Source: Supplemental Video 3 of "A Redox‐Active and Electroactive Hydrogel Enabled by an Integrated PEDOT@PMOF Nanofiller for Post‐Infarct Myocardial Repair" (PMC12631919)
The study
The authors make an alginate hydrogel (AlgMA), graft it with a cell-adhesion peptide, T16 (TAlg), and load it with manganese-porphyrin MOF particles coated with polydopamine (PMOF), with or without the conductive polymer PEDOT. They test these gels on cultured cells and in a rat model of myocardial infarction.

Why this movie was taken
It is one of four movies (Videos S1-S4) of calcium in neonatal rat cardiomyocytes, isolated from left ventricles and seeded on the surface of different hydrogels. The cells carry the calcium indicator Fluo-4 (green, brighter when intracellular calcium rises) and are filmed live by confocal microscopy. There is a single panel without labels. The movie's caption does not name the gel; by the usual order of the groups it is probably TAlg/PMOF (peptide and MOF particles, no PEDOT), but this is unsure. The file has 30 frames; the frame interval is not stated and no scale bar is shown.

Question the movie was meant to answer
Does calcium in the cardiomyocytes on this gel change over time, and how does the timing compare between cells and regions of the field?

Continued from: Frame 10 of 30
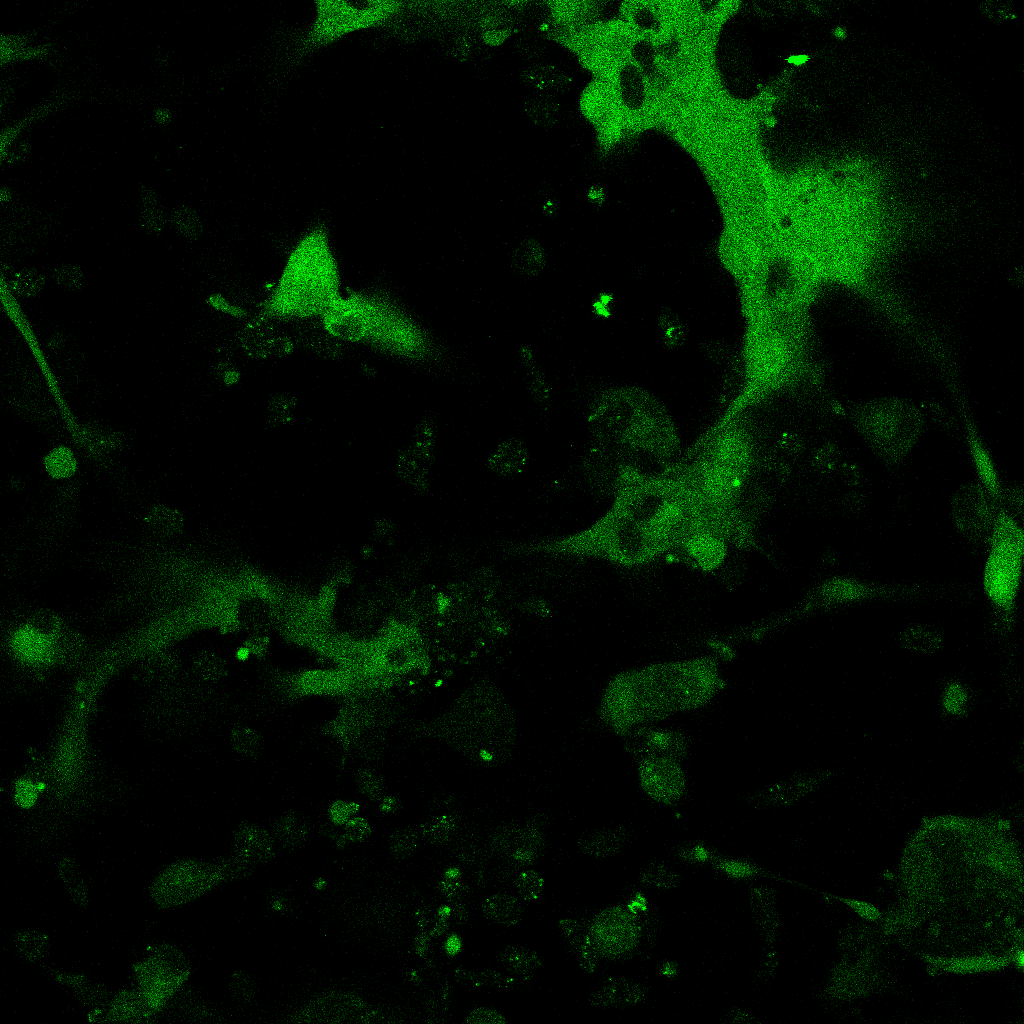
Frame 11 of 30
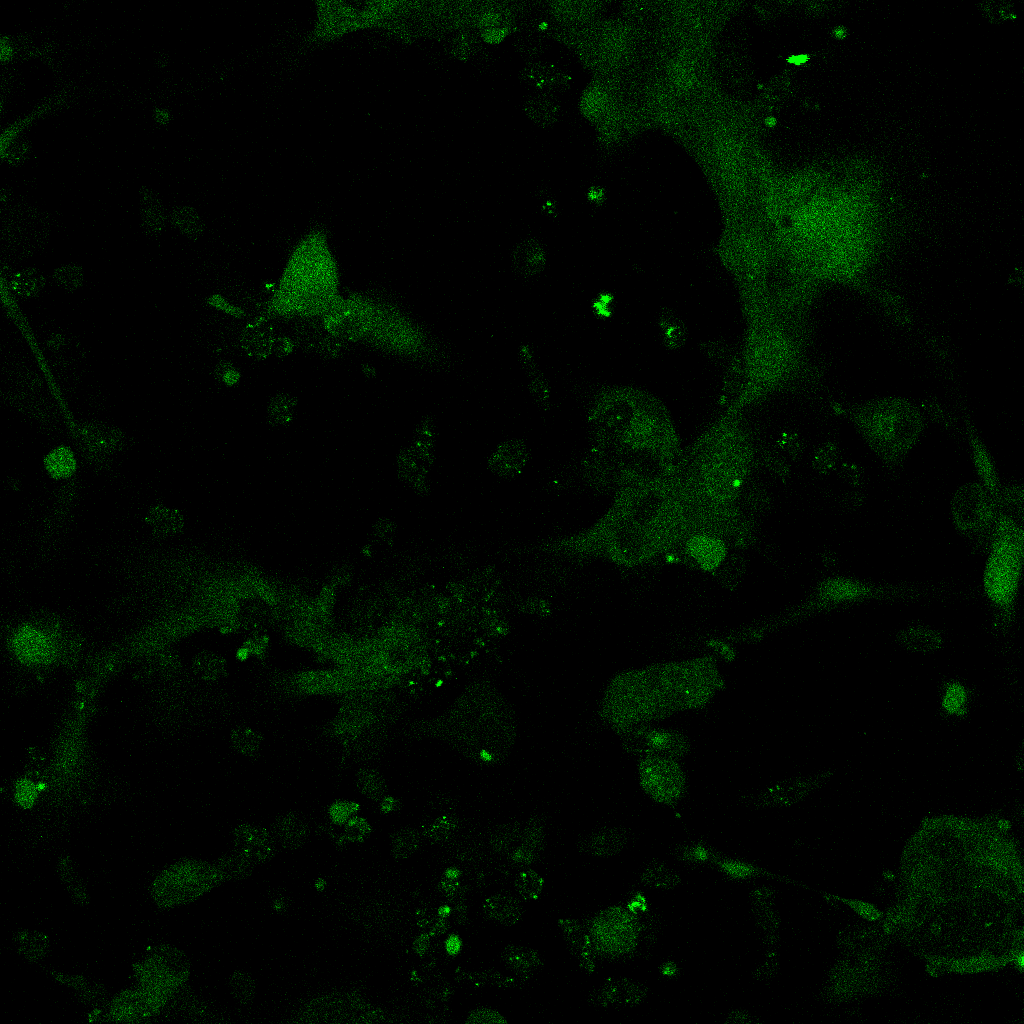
The sheet is clearing its fourth transient, and it relaxes within one frame although this beat came early. Fluo-4 falls steeply along the upper arm and more gently in the lobe and separate strand, which were already lower at frame 10. This fits a downward scan that caught the arm near its peak and the lower cells further into decay. Calcium removal, probably by SERCA and the sodium-calcium exchanger, therefore seems to keep up with the short interval, with no sign of sustained overload.

The isolated pair, the right-hand spindle cells and the process leading to them dim along with the sheet, while the side patch again remains its brightest part. The large lower-right cell and the blocky cell stay low and the bottom cells show no new surge, so no fifth beat has begun by the end of this scan. Whether the early beat was a single ectopic or the start of a faster rhythm depends on the next frames. The triangular cell and the rounded cell above the lobe do not follow the fall.

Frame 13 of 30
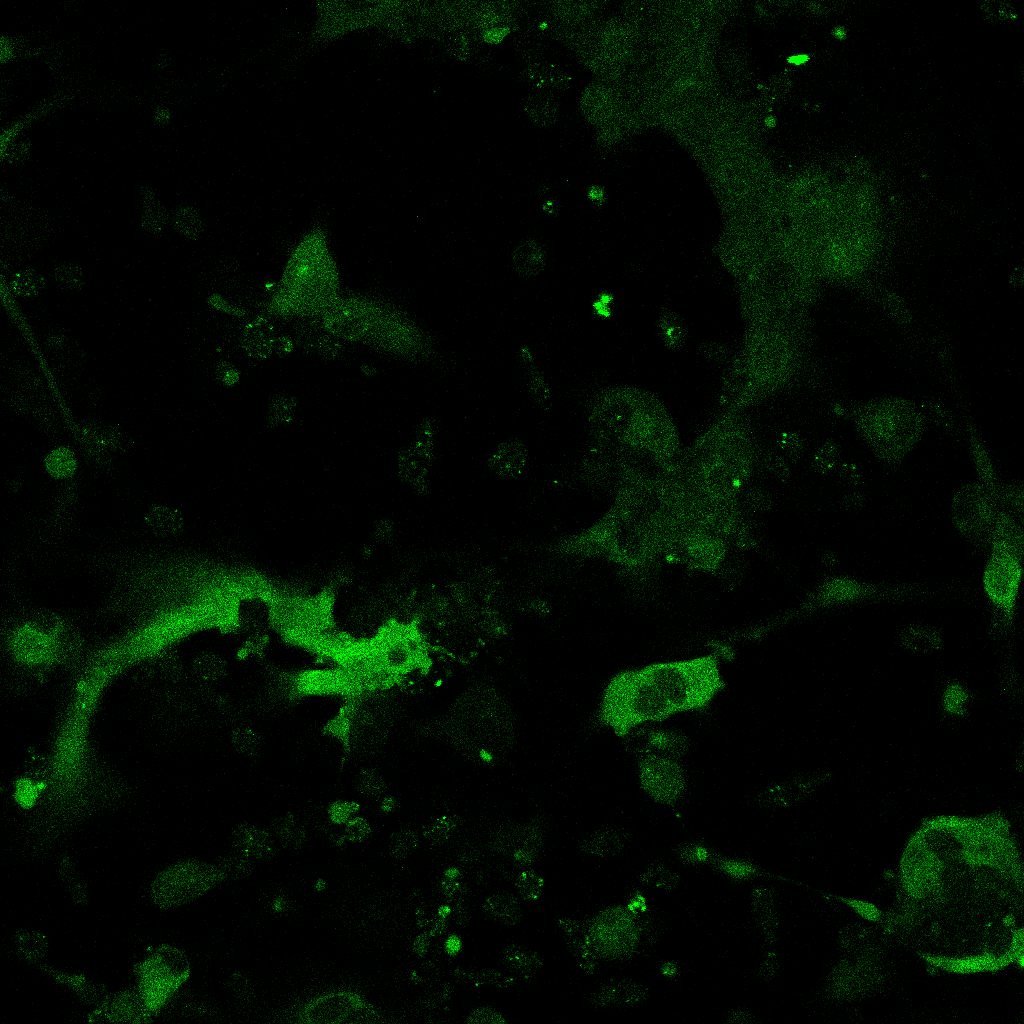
The culture begins a fifth calcium transient after a full pause, so the early fourth beat did not start a sustained fast rhythm. Calcium clears a little further at frame 12. By frame 13 Fluo-4 rises sharply along the separate strand, in the blocky cell, the large lower-right cell and cells at the bottom, and in the lower part of the right-hand spindle cells, while the upper sheet and isolated pair stay near their resting level. This is again the pattern of a shared beat starting mid-scan, in which case the sheet and pair should rise next; a beat confined to the lower cells would leave them dark. The interval of nearly four frames fits one early beat followed by a return to roughly the earlier spacing.

The strand's surge, its strongest in these notes, suggests its weaker rises reflected late sampling rather than poor release. It fills almost uniformly along its branches, as well-coupled cells would, yet the speckled cells at its inner end stay dim, as do rounded bodies within the strand and blocky cell. One cell of the resting pair also shows a small bright patch, perhaps a local, spontaneous release.

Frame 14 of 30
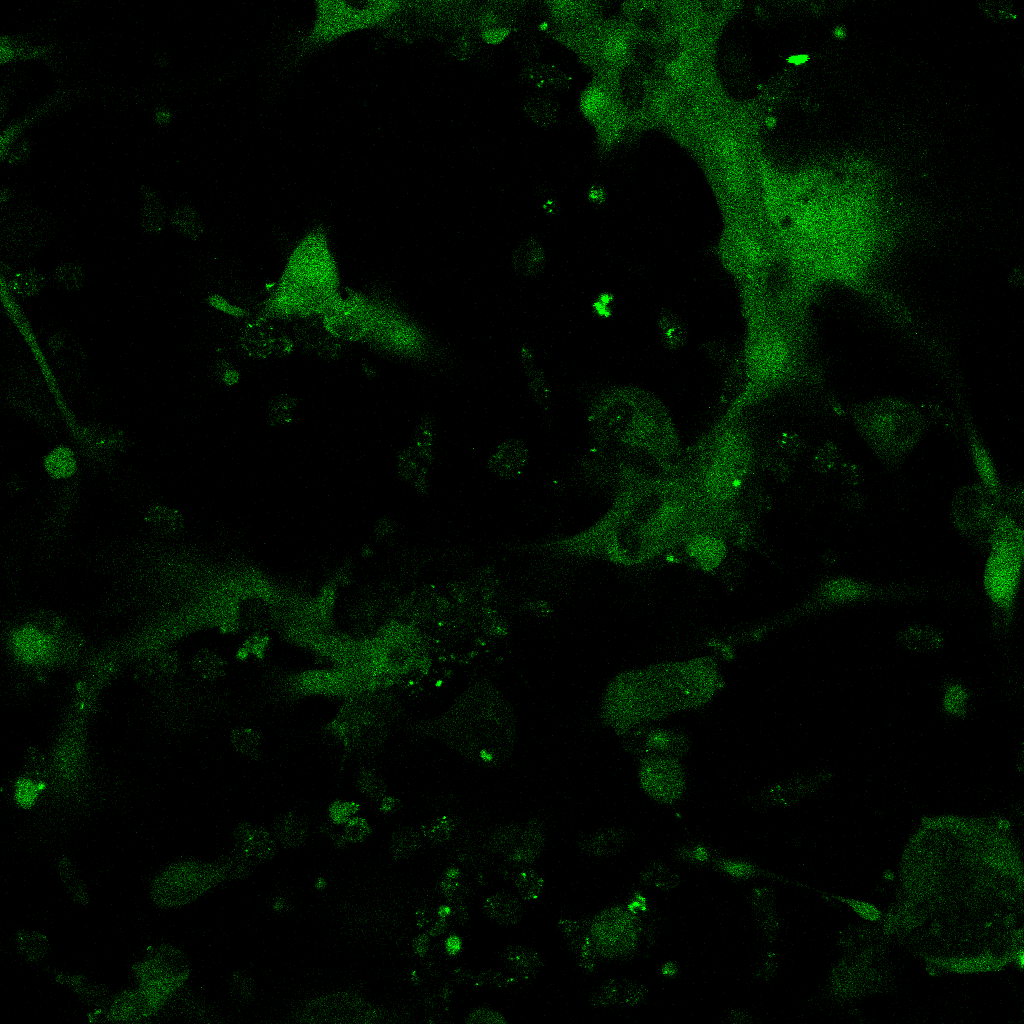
The fifth transient now appears in the upper sheet and the isolated pair, as a shared beat predicted; activity was not confined to the lower cells. Fluo-4 rises through the upper arm, side patch, pair and right-hand spindle cells, and more modestly in the lobe, while the strand, blocky cell and large lower-right cell fall. A slow downward scan would catch the sheet soon after the beat and the strand a full frame later, when much of its calcium has been cleared. A real lower-to-upper delay is still possible, though frame 8 argued against a fixed one.

The strand dims along all its branches, so its clearance looks as shared as its rise. The dark spaces in the blocky cell blend in again as it recovers.

The thin process at the left edge and a small elongated body beside the pair also brighten, so they probably belong to active cells. The triangular cell remains silent.

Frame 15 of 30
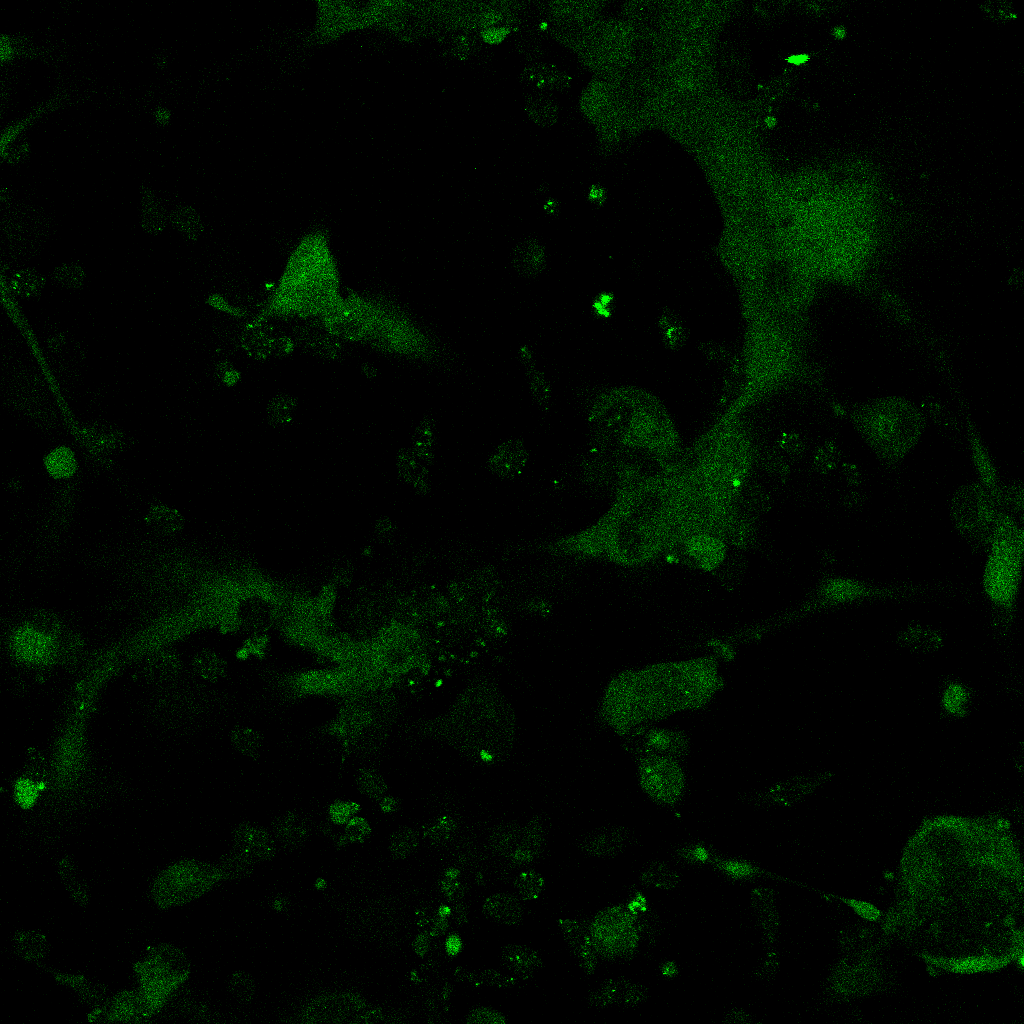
The sheet is clearing its fifth transient, and cytosolic calcium falls most where it had been highest. Fluo-4 drops steeply through the upper arm and side patch and only slightly in the lobe, so arm and lobe now sit at similar levels, while the patch remains the brightest part. The isolated pair, the right-hand spindle cells and the process leading to them dim too, so the pair has again kept the sheet's timing.

The lower cells do not simply keep recovering. The large lower-right cell brightens modestly, the blocky cell and the bottom-left cell slightly, and the lobe and most of the strand hold a little more calcium than at this stage of earlier beats. The excess is small, up to about a fifth of a full transient, but it appears in several cells at once. It could be a sixth beat just beginning, or a weak premature release in cells that have barely recovered; a full shared beat should make the sheet rise next.

The triangular cell shows no matching fall, so bleaching does not explain the sheet's decline.

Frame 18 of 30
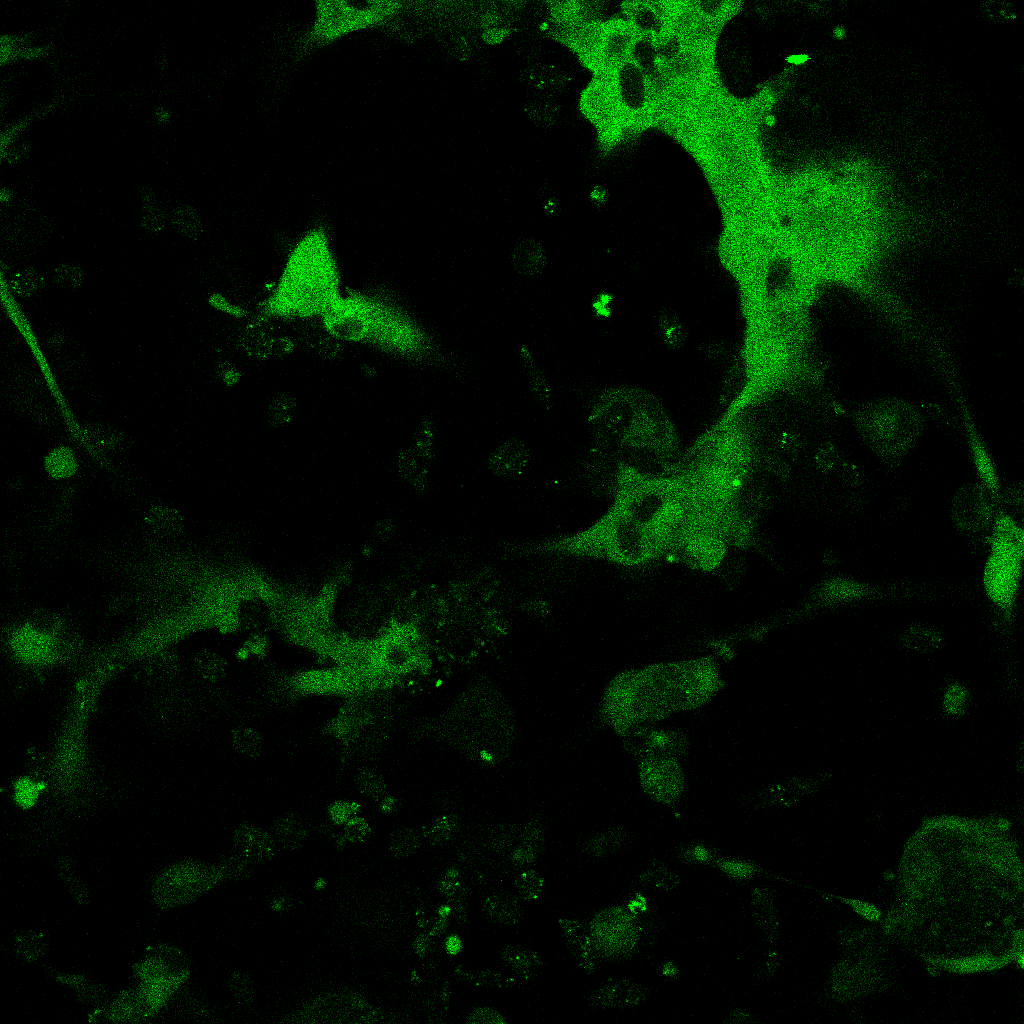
The culture fires a sixth calcium transient after its longest pause so far, roughly four frames or slightly more. The sheet and strand first kept dimming slowly, reaching their lowest level at frame 17, so clearance has a slow tail after its fast start. The weak rise in the lower cells at frame 15 had gone by frame 16 without any rise in the sheet, so it was not the start of a full shared beat.

At frame 17 the large lower-right cell's lower edge brightens, as a beat starting very late in the scan would show, and by frame 18 Fluo-4 surges through the arm, side patch, pair and right-hand spindle cells, less in the lobe and strand. The strong rise suggests the sarcoplasmic reticulum had refilled well. One cell of the pair also shows a bright patch at frame 17, at the same site as the fainter one at frame 13 and nearly twice its resting level. This could be local spontaneous release from a favoured site before the full transient. The triangular cell stays silent.

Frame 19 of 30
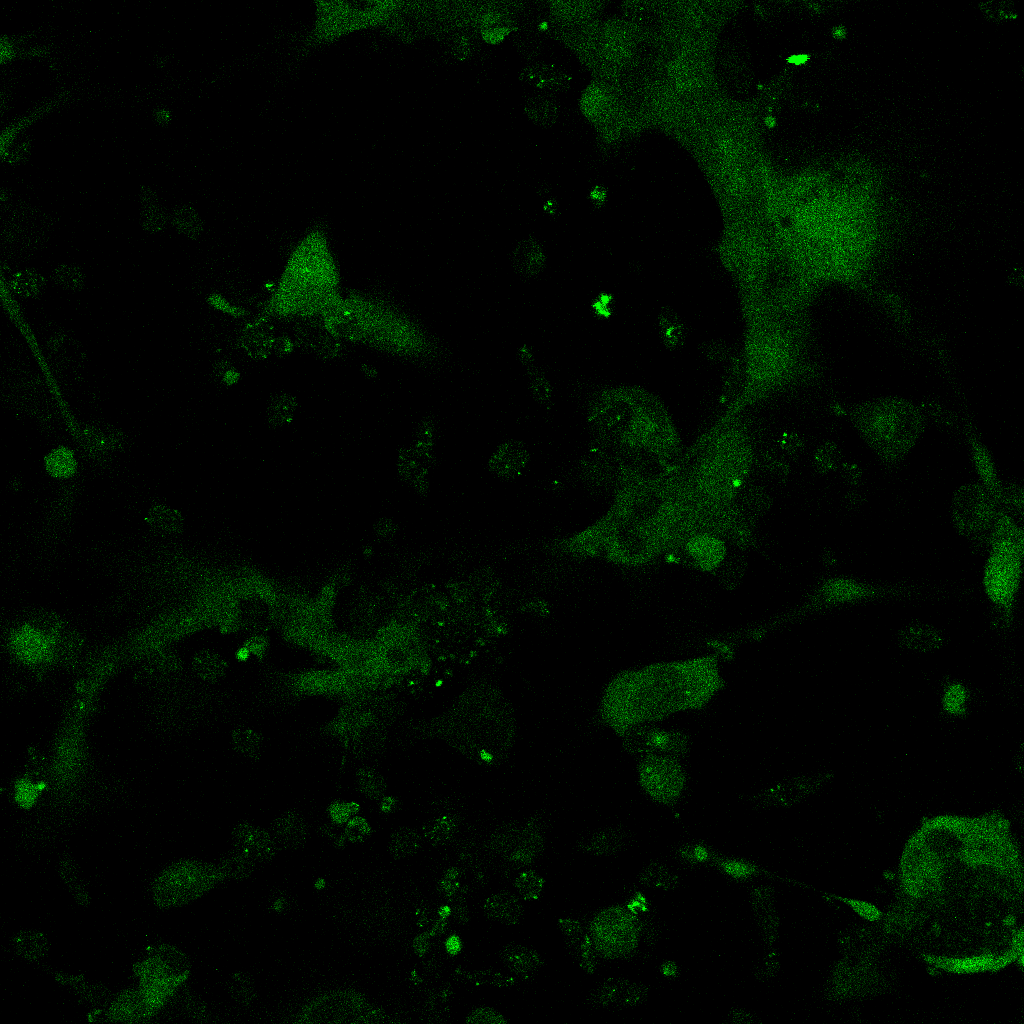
The sheet is clearing its sixth transient, and even after the longest pause most of the released calcium is gone within one frame. Fluo-4 falls steeply through the upper arm, side patch and bridging process, and less in the lobe, isolated pair and strand, much as after earlier beats. A larger rise after rest therefore did not visibly delay removal, probably by SERCA and the sodium-calcium exchanger. The side patch again stays brightest.

The large lower-right cell does the opposite: its upper part and rim brighten to about half a full transient, and dark spaces reappear inside it. The blocky cell holds its level where it should have returned to rest, and the bottom-left cell stays raised too, so calcium is probably being released afresh in several lower cells. This resembles frame 9, just before the early fourth beat, but is weaker. Another premature shared beat may be starting late in the scan, or, as at frame 15, a weak release may be confined to the lower cells, perhaps because they are not fully recovered. A sheet rise in the next frame would favour a shared beat.

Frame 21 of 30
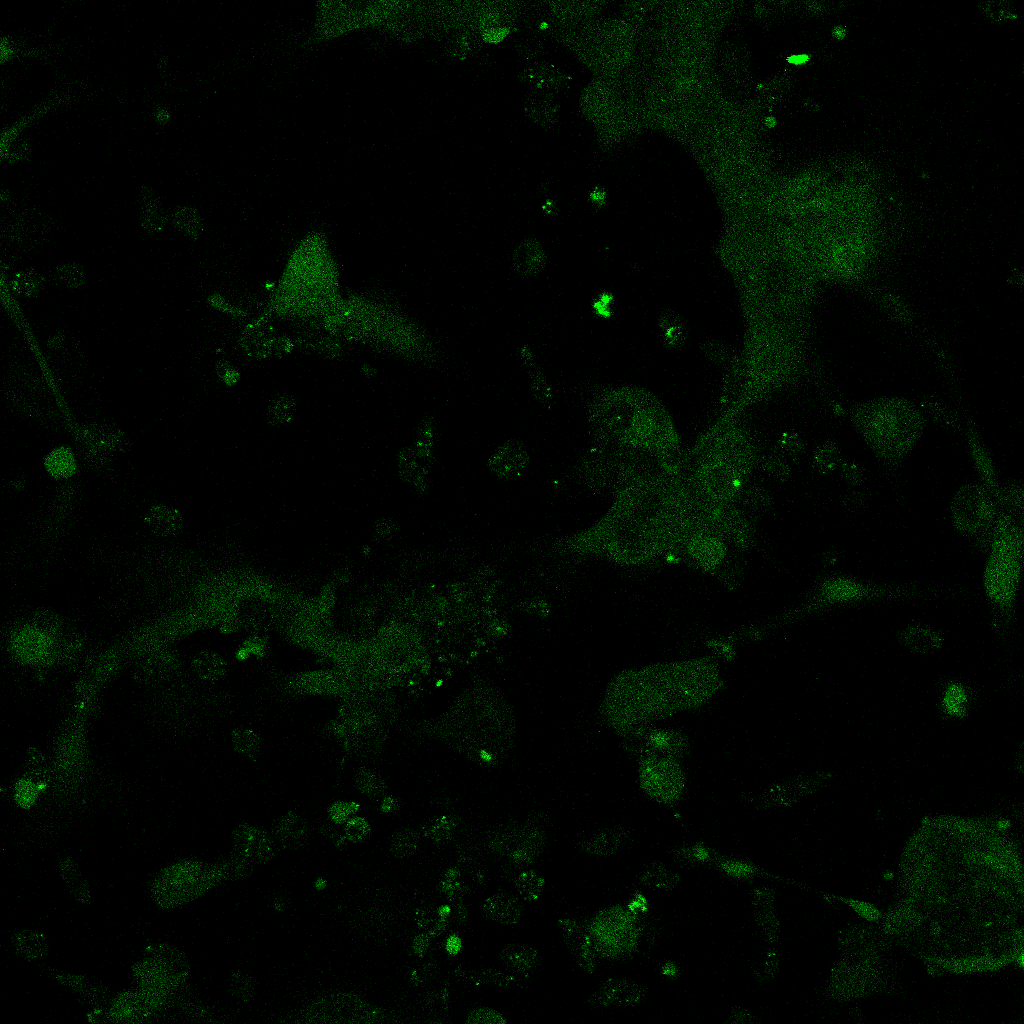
The sheet is still resting after its sixth transient, slowly removing the last of its calcium, and no shared beat has followed. Fluo-4 drifts down through the arm and bridging process over both frames, with smaller changes in the lobe, isolated pair and strand, fitting a fast early decline with a slow tail.

The large lower-right cell's surge at frame 19 has also subsided, mostly within one frame, as has the smaller rise in the blocky cell, and the dark spaces have blended in again. The sheet did not rise at frame 20, so that event was not the start of a full shared beat. Because several lower cells took part, weak premature activity in a locally linked group is likelier than one cell acting alone, though separate spontaneous releases cannot be excluded. The cells recover rather than staying overloaded, although the large cell's lower rim remains brighter.

The side patch dims in step with the arm and at rest keeps about one and a half times the arm's signal, as before earlier beats. Thicker cells or more dye probably explain that standing difference. Its slow fade after each beat lies mainly in its central, nucleus-like oval. The triangular cell barely changes.

